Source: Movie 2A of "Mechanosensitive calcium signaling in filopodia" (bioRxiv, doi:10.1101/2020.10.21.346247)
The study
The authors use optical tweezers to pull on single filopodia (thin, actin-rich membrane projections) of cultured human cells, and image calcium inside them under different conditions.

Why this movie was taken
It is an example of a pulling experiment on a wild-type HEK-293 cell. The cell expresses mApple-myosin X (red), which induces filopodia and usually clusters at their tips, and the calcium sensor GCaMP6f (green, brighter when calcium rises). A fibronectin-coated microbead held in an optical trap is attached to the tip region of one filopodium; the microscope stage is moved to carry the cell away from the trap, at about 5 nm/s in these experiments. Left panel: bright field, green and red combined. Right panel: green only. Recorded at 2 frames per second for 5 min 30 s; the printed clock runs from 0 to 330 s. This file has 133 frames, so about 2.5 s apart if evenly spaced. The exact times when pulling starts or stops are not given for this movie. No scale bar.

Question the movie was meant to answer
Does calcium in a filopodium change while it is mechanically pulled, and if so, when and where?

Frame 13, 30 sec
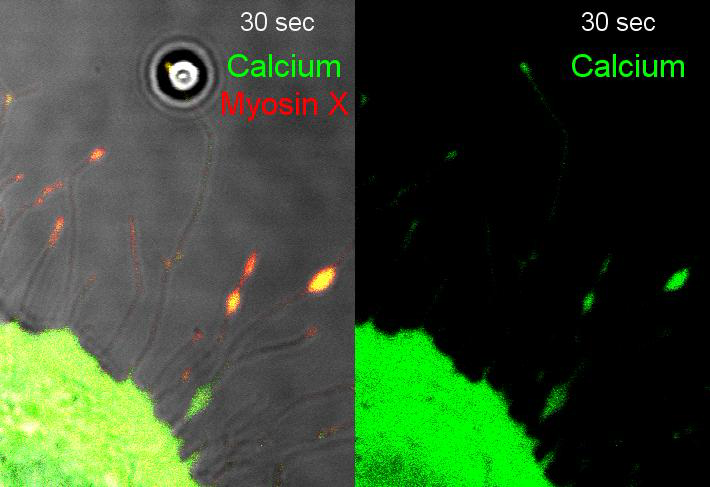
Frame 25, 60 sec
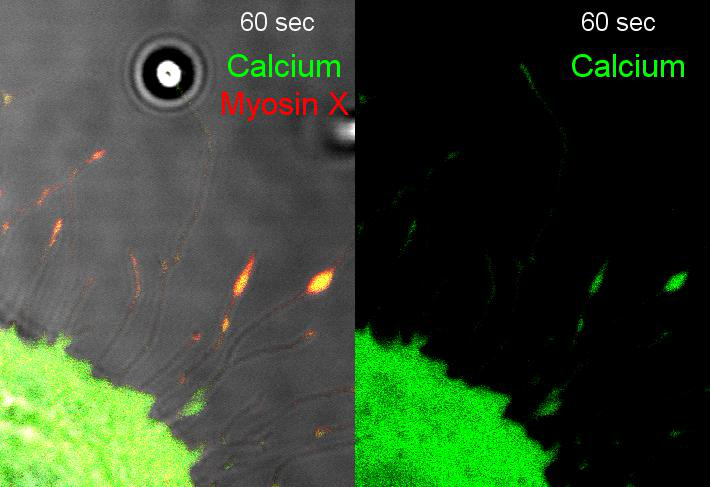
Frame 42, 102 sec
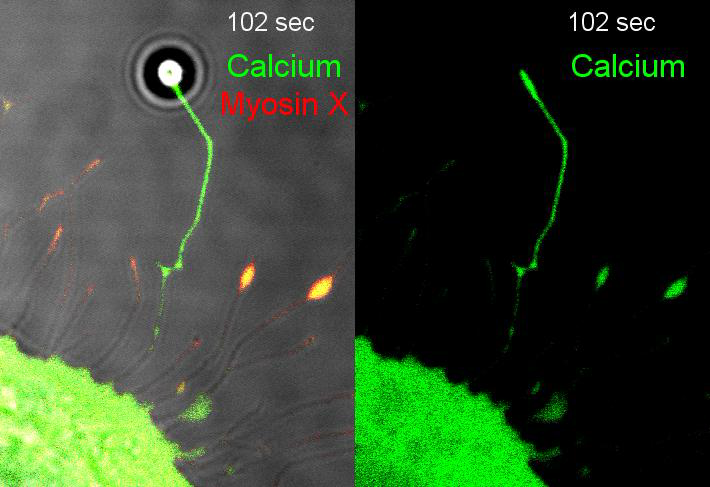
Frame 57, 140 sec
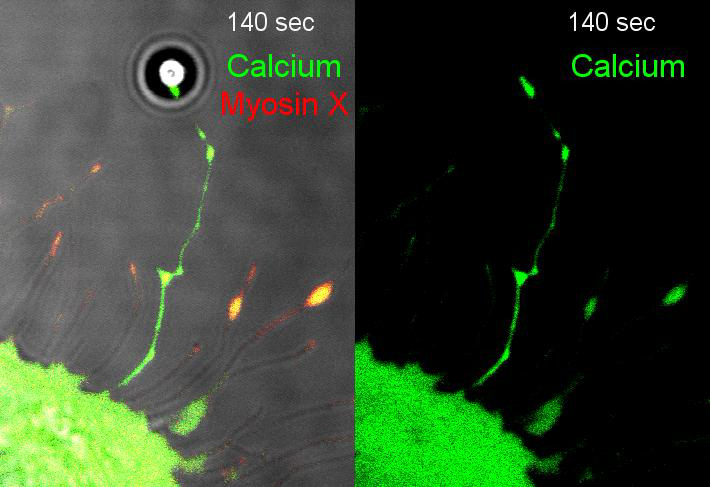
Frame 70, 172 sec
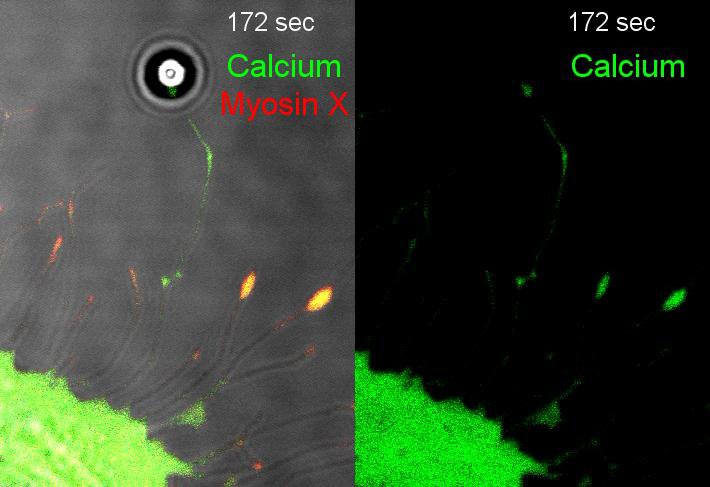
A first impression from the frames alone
Large calcium elevation confined to the held filopodium, with a slow second stage filling the base. Seen: the held filopodium is faint at 92 s and bright from bead to branch at 102 s, while unpulled filopodia and the cell body do not rise in step. The segment between branch and cell margin is only weakly lit at 102 and 112 s, reaches the margin at 122 s and is strongest by 140 s. So a fast stage covers the distal half within seconds and a slow stage of tens of seconds fills the base. Inference: one pulse diffusing down an open tube should not need two such different speeds. The branch may act as a diffusion barrier, pumps near the body may hold the front until entry outruns them, basal channels may open later, or sensor-rich cytoplasm may be pushed cellward. The local elevation is the clearest answer to the movie's question; the two-stage spread is less expected.

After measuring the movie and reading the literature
Pulled filopodium calcium spreads tip-to-base in two seconds
In one pulled cell projection, calcium rises near the tip and reaches the base within about two seconds, and the base then brightens and dims for half a minute, so the slow filling seen in still frames is not a second, slower front, although a mildly slower base is not excluded.

What cannot be tested here comes first: there is no usable volume marker, no force trace and no channel block for this filopodium, so the cause of the slow change in its base is open.

The movie asks when and where calcium changes during a pull. In this one filopodium, at about 100.5 s, the distal shaft rises about sevenfold between two frames while unpulled neighbours and the cell body stay steady. That half of the finding stands and is the paper's main result (9 of 11 pulled filopodia).

The other half, a base filled by a separate stage of tens of seconds, does not survive Movie 2B, the same event at two frames per second. Signal starts near the bead, passes the branch 8.7 um away after about 0.7-0.8 s and is close to the margin, 12 um away, after 1.4-2 s. With a saturating sensor one diffusion constant describes both sides of the branch. The test has limits. Tenfold slower transport in the base is disfavoured, and simulated data show that the fit would detect it, but two- to fivefold slowing fits as well as none, and with a linear sensor two constants fit better.

What is slow is base brightness. It rises by 107 s, halves by 112 s, peaks at 122 s, dips and rises again; the stills happened to catch onset, trough and peak. Up to 132 s it follows the distal shaft with up to one frame of lag. I infer that the unsaturated base reports source strength hidden by the bright distal part. Against this, in later bursts the base leads the mid-shaft in 3 of 10 peaks, and Fig 4C,F contain streaks strongest on the cell-body side, so extra entry along the base may contribute. After 135 s the shaft thins and beads, so the 140 s maximum mixes calcium with shape. Earlier, sensor redistribution is unlikely as the main cause, since the base later returns to its starting level.

Graded reach repeats in 2 of 2 independent signalling movies without a comparable branch, and the shaft stays dark in 1 of 1 EGTA movie. In Movie 4, base peaks track tip peaks over 10 pulses, but duration does not reach significance.

The preprint states tip-to-body propagation as a general trend and plots heatmaps of other filopodia; Fig S3B appears to mark this filopodium's contour without a profile. Tip-first filopodial entry is also known in growth cones. What is left is small: one measured arrival time, and a possible link between pulse strength and reach.

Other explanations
Extra or later entry along the base, regenerative or through L-type channels (0.3 as a contributor to slow amplitude): for, base leads mid-shaft in 3 of 10 later peaks, body-side streaks in Fig 4C,F, base grows 115-135 s while the distal shaft is nearly flat. Against: at onset (1 of 1) the tip is first.
Pumps near the body overcome by stronger entry (0.3 as a contributor): fitted loss rate unconstrained (0.003-1.2 per s across ratios), so not separable from the sink.
Branch as a barrier setting a delay of tens of seconds (0.05): against, arrival in about 2 s and tenfold slowing disfavoured. A mild two- to fivefold slowing (0.3) remains possible, from a narrower or more crowded base.
Sensor-rich cytoplasm pushed cellward (0.1 as main cause before 132 s; real contributor after 135 s): for, drifting swelling and beading. Against, upper base leg returns from up to 728 to 17-35 by 165 and 170-172.5 s, against 31-43 at 85-100 s, and it dips and recovers at 107-120 s. Red cannot serve as volume marker: it jumps with green (distal 59 to 206).
Focus change (under 0.05): neighbours and cell body steady at onset.

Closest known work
Nearest opened: the source preprint itself; same movie, tip-to-body direction, oscillation, heatmaps of other filopodia. Left: a speed for this event and the base-amplitude description.
PMC3907062, Shim 2013 (opened in part): tip-to-base kymographs of calcium entry in Xenopus growth-cone filopodia at 0.2 s; initial entry largely at the tip. Differs: no pulling, STIM1/TRPC1 entry, membrane-tethered sensor.
PMC3192802, Biess 2011 (opened in part): calcium spread in dendrites as effective 1D diffusion with buffers and pumps, predicted under 5 um. Same idea of attenuation along a tube; differs: neurons, model.
PMC5146291 and PMC6689027 (abstracts only): L-type channels at filopodia; trap pulling on myosin X filopodia.

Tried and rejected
Line broken at the branch: slightly worse than a distance-squared law (rms 0.092 vs 0.078 s at 25%; 0.171 vs 0.158 s at 50%). Second diffusion constant: not needed with a saturating sensor, preferred with a linear one. Line-scan delay: constant changes from about 16 to 13 um2/s; scan mode unknown. Red as volume marker: contaminated by green. Focus, duplicates: rejected. My earlier claim that the base never leads: withdrawn (3 of 10). My earlier claim that pulse duration sets reach: not significant. An earlier flash at 50 s lights tip 1003 and distal 437 with base 8, so the distal part can light without the base.

